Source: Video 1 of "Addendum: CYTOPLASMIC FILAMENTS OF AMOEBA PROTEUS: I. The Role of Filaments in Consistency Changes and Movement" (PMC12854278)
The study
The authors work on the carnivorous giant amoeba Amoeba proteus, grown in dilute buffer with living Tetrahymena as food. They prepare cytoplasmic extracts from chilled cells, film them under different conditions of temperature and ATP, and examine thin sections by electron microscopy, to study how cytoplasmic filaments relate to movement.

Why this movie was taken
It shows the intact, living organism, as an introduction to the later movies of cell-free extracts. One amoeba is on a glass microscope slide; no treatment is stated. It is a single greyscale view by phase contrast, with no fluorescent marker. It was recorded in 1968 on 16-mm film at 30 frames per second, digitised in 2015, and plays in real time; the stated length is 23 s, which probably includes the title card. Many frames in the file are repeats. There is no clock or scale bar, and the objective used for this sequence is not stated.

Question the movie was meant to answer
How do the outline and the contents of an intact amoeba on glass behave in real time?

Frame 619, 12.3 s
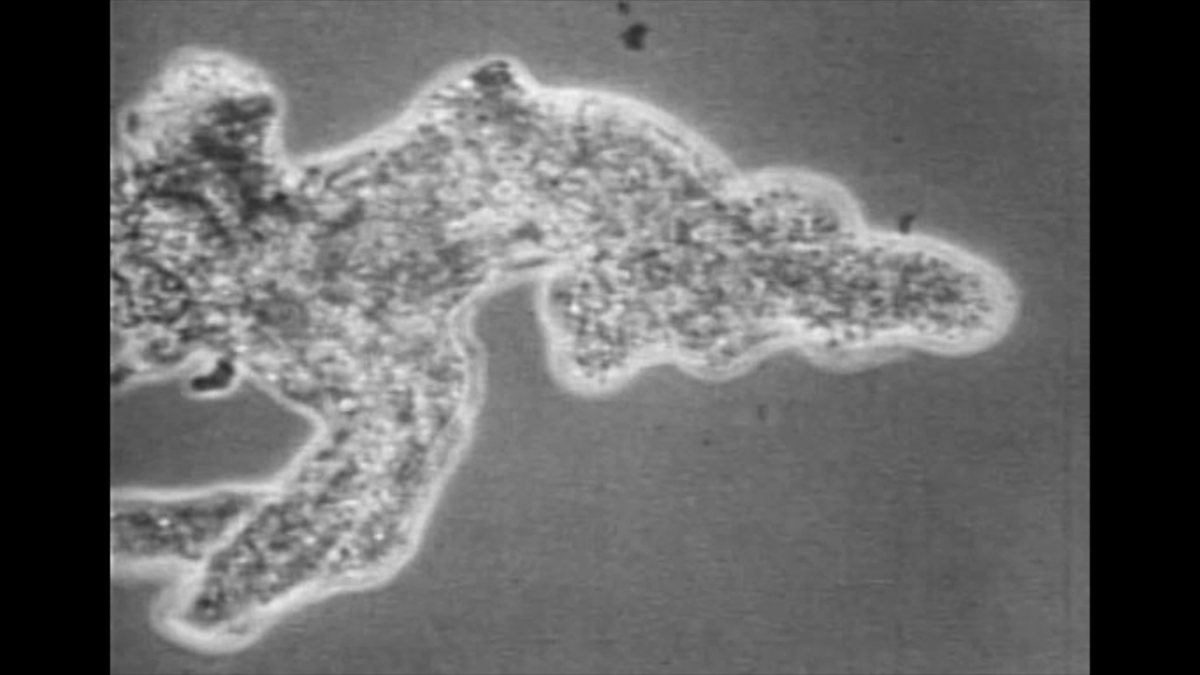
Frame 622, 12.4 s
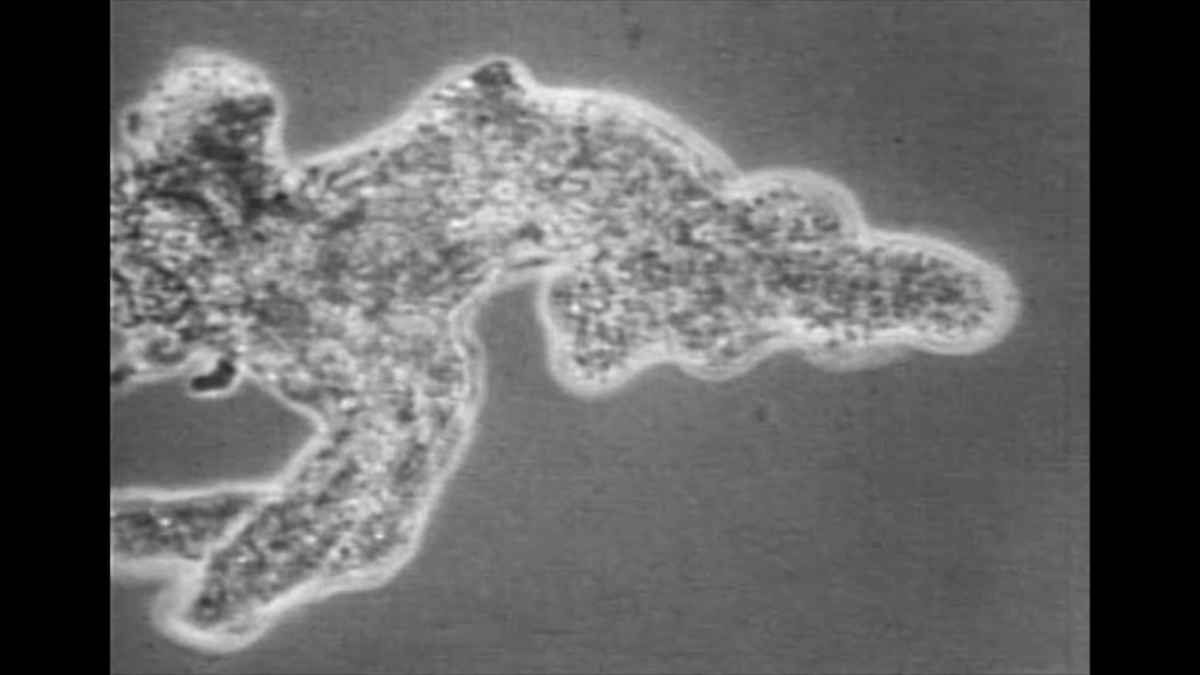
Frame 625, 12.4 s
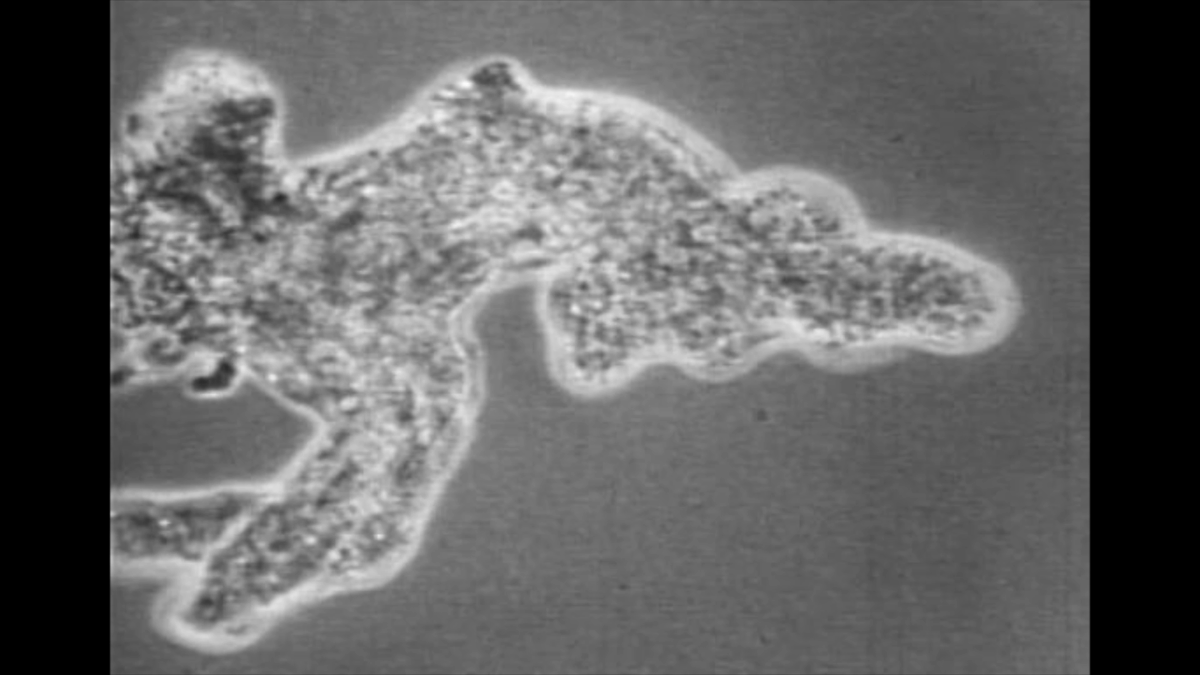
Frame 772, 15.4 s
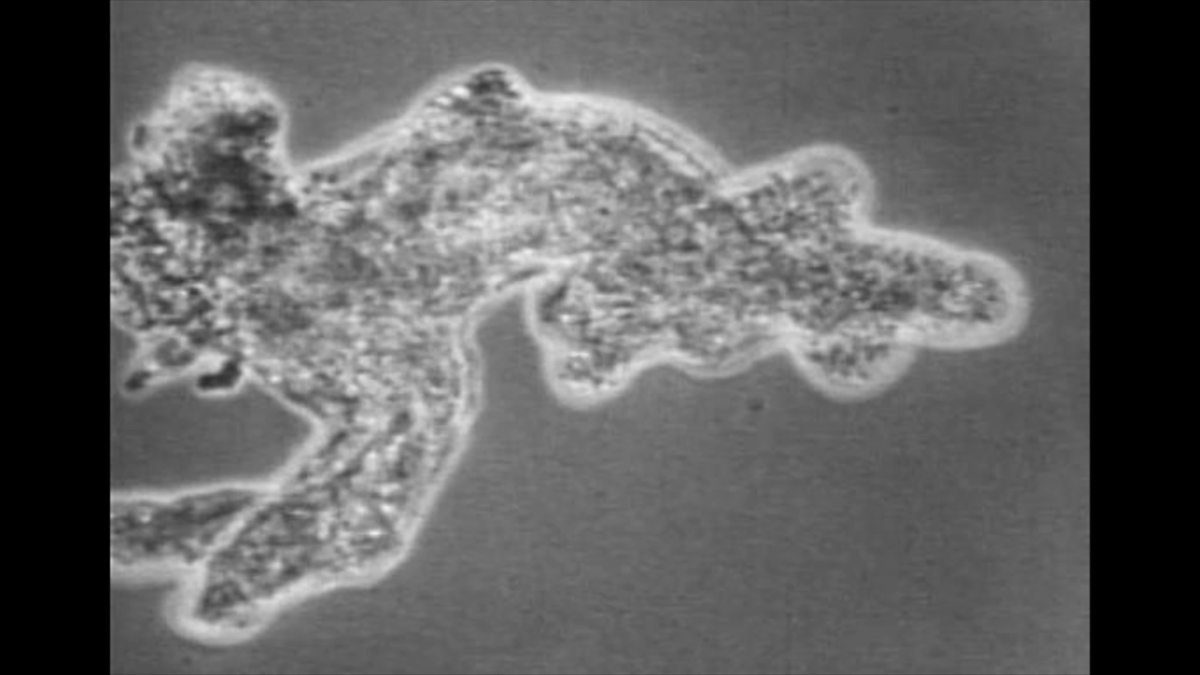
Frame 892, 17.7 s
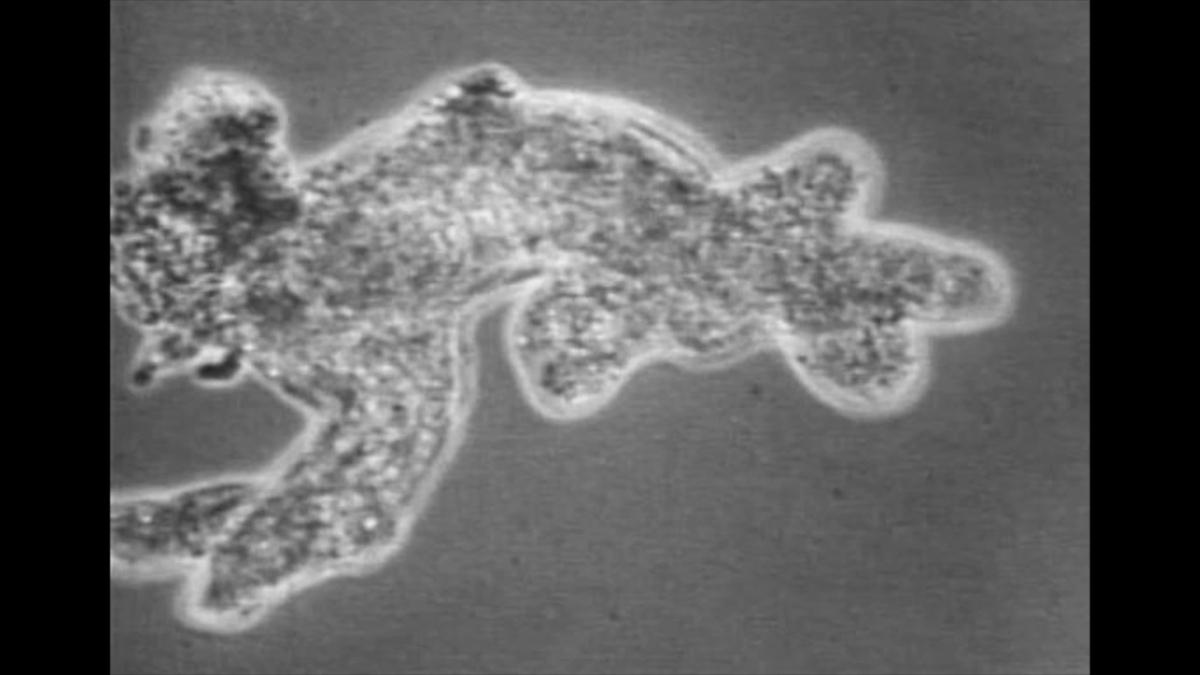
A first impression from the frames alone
A second contour inside the membrane spreads from margin to margin, and on the upper margin it precedes withdrawal of the tip. The summary described double contours at 23.0 s, but the sheets show one earlier. A thin line parallel to the upper margin behind the forward shoulder is visible from about 12.4–13.1 s. A pale granule-free strip then widens beside the rear knob at about 15–17 s, the margin between the lobes doubles, and the old tip and outer bent arm follow by about 19–21 s. A short double contour already exists at the inner bend at 9.6 s. The membrane may detach from, or fold over, a shrinking granular gel as each region stops extending. If so, the second contour marks cortex that has switched to contraction, and the upper margin switched before the tip reversed. Other work reports wrinkled membrane at the rear of this species. Focus and phase fringes remain a serious alternative.

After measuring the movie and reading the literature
Withdrawing amoeba edges show lines beneath the outline
In one crawling amoeba, three edge stretches that pulled inward gained or strengthened lines running parallel to the outline, but two other stretches that were not clearly pulling inward showed such lines too, and the line on the upper edge was already there when the shot began, so it is no shown early sign of the tip's withdrawal.

Large amoebae push out broad pseudopods and abandon others. In this shot of one cell the leading tip advances, stalls and reverses while new lobes grow beside it. The first reader saw a second contour spread along non-extending margins, starting on the upper edge before the tip withdrew, and read it as membrane separating from a contracting gel. What would test that reading, a membrane dye, an actin marker or a focus series, does not exist here, so the cause is untested.

The lines are real. They are visible in averaged crops and persist in kymographs. Of three margins that withdrew, all three showed them. The outer arm has a single bright band until about frame 770, then a dark line whose mean depth rises from about 3-6 to 21 grey levels as the edge moves inward. The gap between the lobes has faint lines from the start that strengthen as it withdraws. The tip reaches furthest at frame 727 but divides only from about 850-980. More than one inner line is usual, so 'double contour' understates it.

Two of four margins that did not clearly withdraw also showed lines. The upper margin has its line in the first live frames (depth 16 at frame 487), rising to about 54, while nearly still; the knob was advancing. So the ordering claim fails: the upper line's start was not recorded, and at arm and tip the line follows inward movement. Over the whole outline the relation to edge speed is weak (rho -0.18; -0.08 normalised, with a bootstrap interval including zero).

My preferred explanation, at about even odds, is surface folding, ridging or an exposed hyaline layer where a pseudopod loses volume. Wrinkling at contracting regions of this species is established. The strong rival is optical: a thick edge lifting or rounding can give parallel fringes. Granule sharpness fell in six of seven boxes, and line strength tracks edge slope better than speed. Against refocusing as the only cause, margins change at different times and the advancing lobes do not split by eye. Detachment from a gel is not shown, and several lines argue against one gap.

The source paper says nothing of the cell outline, both figures are unrelated, and the three other movies lack a cell edge. What remains new is only timing at individual margins in one cell over 13 s. I rate it a probably known kind of change, visible but mechanistically open.

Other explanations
1. Phase halo and defocus fringes, or upper and lower edges seen at two heights as a part lifts or rounds (about 0.4). FOR: several parallel lines; granule sharpness fell from first to last bin in 6 of 7 boxes (body 3.11 to 2.51, shoulder 2.92 to 2.21, front 3.46 to 2.26, arm 3.07 to 2.68, upper arm 2.71 to 2.19, tip core 3.28 to 2.02; rear body unchanged at 4.73 to 4.76), which could be partial focus change or thinning and motion of the contents; trough tracks outer-edge slope (partial rho 0.37) better than velocity (-0.16). AGAINST a field-wide change as the sole cause: line onsets differ between margins, the advancing lobes in the same field do not split by eye, and the rear body stays sharp. Local height is not excluded.
2. Membrane detached from a contracting granular gel (first reader; about 0.08). FOR: the outermost line in the gap moves from about 12 to 17 px inward. AGAINST: multiple lines are not expected from one gap; lag at arm and tip; no marker.
3. Film, stage or display artefact (about 0.02). Brightness steps near frames 950 and 1100 were normalised in a check. Stage drift is not supported: camera specks stay fixed and free particles move in different directions. The glass frame itself is not independently known.

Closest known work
Nearest: PMC9986612 (opened), light-sheet imaging of Amoeba proteus, reviewing the total folding and unfolding model: cortex contraction wrinkles the posterior membrane and wrinkles unfold towards the front. Same: species, folding where the cell contracts. Left as new: only the timing at individual margins of one branching pseudopod within seconds, in one cell; no phase-contrast double contour in the passages read.
PMC4632591 (opened): bleb retraction model; wrinkles if the cortex shrinks faster than the membrane. Different system, and a model.
PMC3734023 (opened in passages): amoeba extract with a contracting actomyosin boundary; no double contour in those passages.
PMC11673790 (opened in passages): hyaline caps, ridges and folds as standard characters of moving amoebae; no timing.
Older Amoeba proteus papers on membrane folding cited there were not opened.

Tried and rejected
A fixed grey threshold with tip windows touching the frame border spoiled the tip kymographs; replaced by lab-fixed lines and a normalised mask. Reading the upward mote as stage drift was rejected after tracking all background specks; the phase-correlation attempt in a check crashed and was not repeated. A check failed on syntax and was rerun as a check. The per-patch trough score does not separate line from granule texture (null as high as signal), so its p-values, from overlapping patches and times, were not used.

